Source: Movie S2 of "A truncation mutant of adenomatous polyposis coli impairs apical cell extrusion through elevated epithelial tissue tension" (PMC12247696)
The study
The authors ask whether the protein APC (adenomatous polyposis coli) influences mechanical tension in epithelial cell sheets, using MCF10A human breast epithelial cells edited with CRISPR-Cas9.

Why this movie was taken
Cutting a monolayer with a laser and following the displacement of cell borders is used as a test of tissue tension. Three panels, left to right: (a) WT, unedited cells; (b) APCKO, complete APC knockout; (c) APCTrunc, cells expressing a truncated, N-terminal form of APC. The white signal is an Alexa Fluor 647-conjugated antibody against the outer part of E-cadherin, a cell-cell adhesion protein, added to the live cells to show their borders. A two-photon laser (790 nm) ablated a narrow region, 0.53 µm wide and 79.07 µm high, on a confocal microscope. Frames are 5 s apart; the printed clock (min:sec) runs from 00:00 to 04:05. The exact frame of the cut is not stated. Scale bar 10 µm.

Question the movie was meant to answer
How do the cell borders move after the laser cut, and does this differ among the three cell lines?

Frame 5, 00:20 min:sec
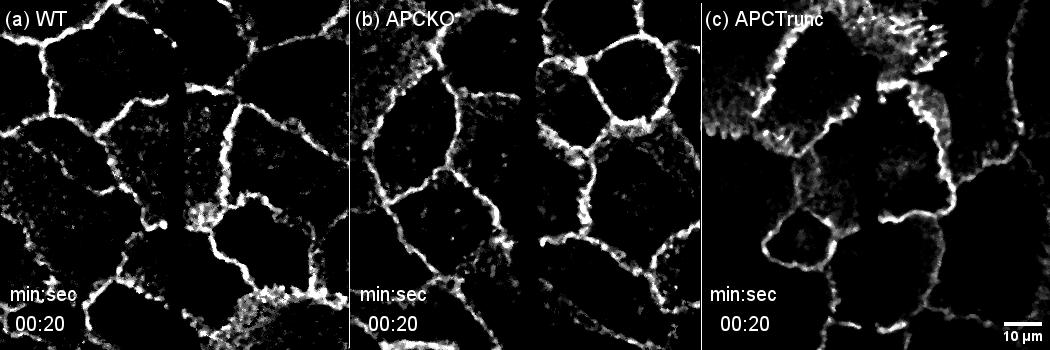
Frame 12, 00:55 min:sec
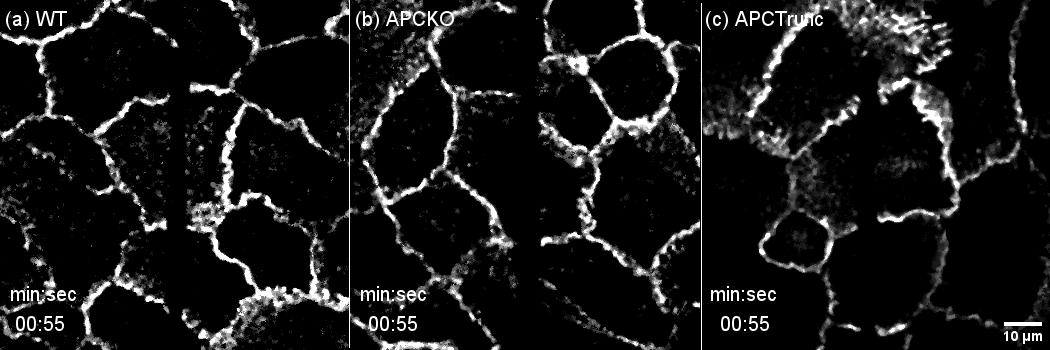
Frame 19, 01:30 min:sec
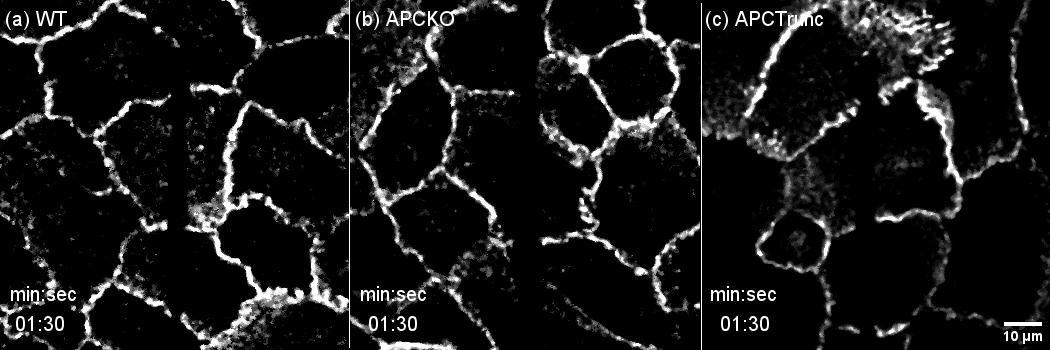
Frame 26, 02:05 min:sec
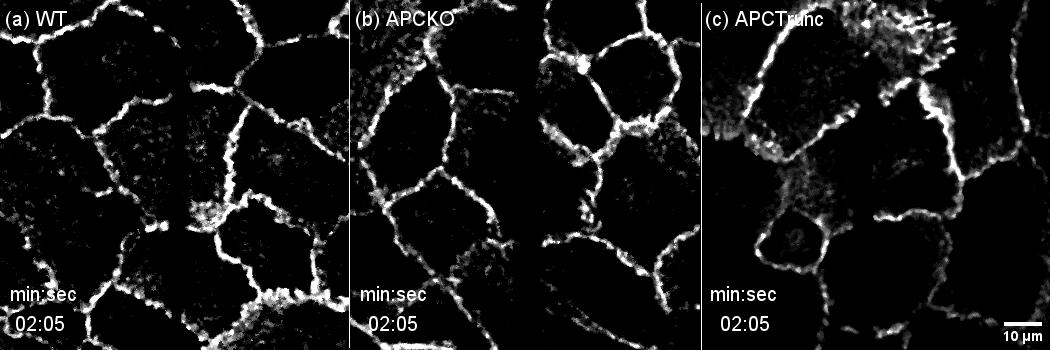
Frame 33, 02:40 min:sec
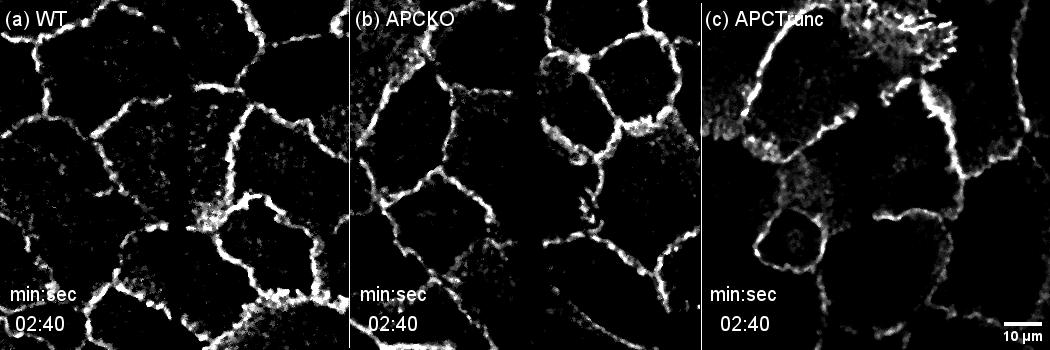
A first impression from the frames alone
Most later strain appears in the labelled stubs and surface beside the cut, while the unlabelled gap widens little. Seen: after 00:05 the APCTrunc vertices keep moving apart by several µm, but the label-free gap in the upper border widens by only about 1 µm. The upper left stub keeps its tip nearly fixed, becomes longer and straighter, and its vertex retreats. Known: a fully severed, tensed border should pull its free ends back and relax. Inference: these borders may be bleached or only partly cut, so they are being stretched by neighbours because the central cell's cortical or basal actomyosin was disabled. The assay would then report loss of whole-cell contractility more than border tension. The alternative is that tips are stuck to substrate or damaged material.

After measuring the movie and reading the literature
Some laser-cut cell borders stretch after release
After a laser line is drawn across a cell sheet, the dark gap in each cell border is partly just lost dye, and over the next four minutes about half of the still-labelled border pieces beside it lengthen by a tenth or more while uncut borders lying along the pull shorten.

When a laser line crosses an epithelial sheet, a border's dye can be destroyed, the border can be severed, or the cells carrying it can lose contractility. The first reader proposed that borders here were mainly bleached and then stretched. One dye and one field per genotype cannot decide that: there is no membrane, F-actin or myosin marker and no bleach-only control. What can be measured supports part of it.

Label loss is real and wider than the nominal 0.53 µm. A straight stripe appears in one frame, erasing borders and surface spots. At the bottom APCTrunc border a 4.2 µm gap appears although its edges move 0.3 µm or less. The gap at 00:05 is therefore not a measure of recoil.

Later stretching is real in some stubs. From 00:05 to 04:05, 7 of 14 lengthen by about 10% or more (5 of 7 borders), most consistently in APCTrunc, and puncta fan apart along the upper APCTrunc border. The stronger claim, that stubs take most of the separation, holds in 3 of 7 borders. Per unit length, the region containing the gap strains most in 4 of 7, equally in 2 and least in 1. For the featured border, the gap widens by 2.1 µm rather than 1, and its left tip moves 2.8 µm.

The first 5 s were overlooked. The upper left APCTrunc stub shortens by about 1 µm, tip ahead of vertex, at all five patch sizes; blanking the stripe alone produces no more than 0.02 µm. A weaker case is the lower right APCKO stub. That fits severing of a tensed border, but only in 2 of 14 stubs. The other 12 give no robust sign, so bleaching without severing stays open for them, especially the lower APCTrunc border, which extends uniformly.

The likeliest account is abrupt release followed by passive stretching of struck cells. Among 14 uncut borders, those lying along the pull shorten (Spearman -0.71), though they were hand-picked and vary from -17 to +14%. Loss of actomyosin is inference.

The paper's readout is the separation of the central cell's side borders, called tissue recoil, so it does not use the gap and is not undermined by it. Bleaching and stub strain are not discussed, and Figure S1 has no ablation panel. That recoil involves whole-cell contractility, with local expansion and surrounding contraction, and that weak pulses only bleach, is in print. What remains is a modest caution about reading cut ends in this movie.

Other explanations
1. Borders bleached but intact, pulled along with the cell (first reader). For: 12 of 14 stubs lack robust tip-led retraction; C low strain is uniform (.23/.19/.19); C bottom gap appears almost without motion. Against: C up left and, weaker, APCKO lower right retract tip-first; in 4 of 7 borders strain is highest across the gap. About 25% as a general account; about 40% for C low alone. A 5 s delay could hide a recoil and its reversal.

2. Full severing with tips then stuck to substrate or damaged material. For: the right C up tip (0.35 µm) and left WT upper tip (about 0) stay put after 00:05 while their vertices move. Against: 5 of the other tips tracked on these five borders (C up left, B up left, B low both, A up right) move 1.7-2.8 µm. About 25% as a local contributor, compatible with the best account.

3. Stub rising into focus, or E-cadherin spreading into the stripe. Against: puncta along C up separate progressively, tracking correlation 0.95 or higher; stripe label stays near zero in APCKO and APCTrunc and reaches only 0.84 against flanks of 7.6-10.3 in WT. Focus was not directly tested (single plane). About 5%.

4. Drift or ordinary remodelling. Uncut borders vary by -17 to +14%, so a lone 10% change is unremarkable; but the change depends on direction. About 10%, mainly for the smaller stub changes.

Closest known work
Nearest: PMC6424563 (opened), laser ablation in Xenopus epithelium. Junction recoil fell with anillin overexpression although vinculin indicated higher junction tension, explained by medial-apical actomyosin; strain maps separated local expansion of the ablated cell from contraction of surrounding tissue. Same: recoil depends on more than the junction; struck cell expands while surroundings contract. Differs: organism, separate junctional and medial cuts; no stripe or stub-length measure in the passages read.

PMC10366990 (opened): two-photon microdissection protocol in Drosophila stating that too little power only bleaches and does not rupture the cytoskeleton. Same: bleach versus cut ambiguity.

PMC6550071 and PMC7263567: search results only, not opened. Arnold et al. 2019, cited for the assay, was not found or read.

Left as new: only the per-border measurement in this movie (lost label versus recoil, and stub versus gap strain).

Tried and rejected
Frame 1 to 2 tracking with a 4-px search saturated at 1.05 µm; redone with 9-10 px. An earlier draft said free ends snap back in general and counted 5 borders for gap strain; the counts are 2 of 14 stubs and 4 of 7 borders, and C up right, which depends on patch size (-0.92 to -0.15 µm), is not counted as retraction. APCKO lower left changes sign with patch size (+0.32 to -0.59) and tracks poorly (minimum correlation 0.68). WT lower right jumps in the control step with small patches. Stripe width by row percentiles failed in WT and APCTrunc. Label return as evidence of continuous membrane is too weak in WT and absent elsewhere. Near-tip patches lie outside the gap, so their interval includes some labelled stub on each side, and fading shifts threshold edges.

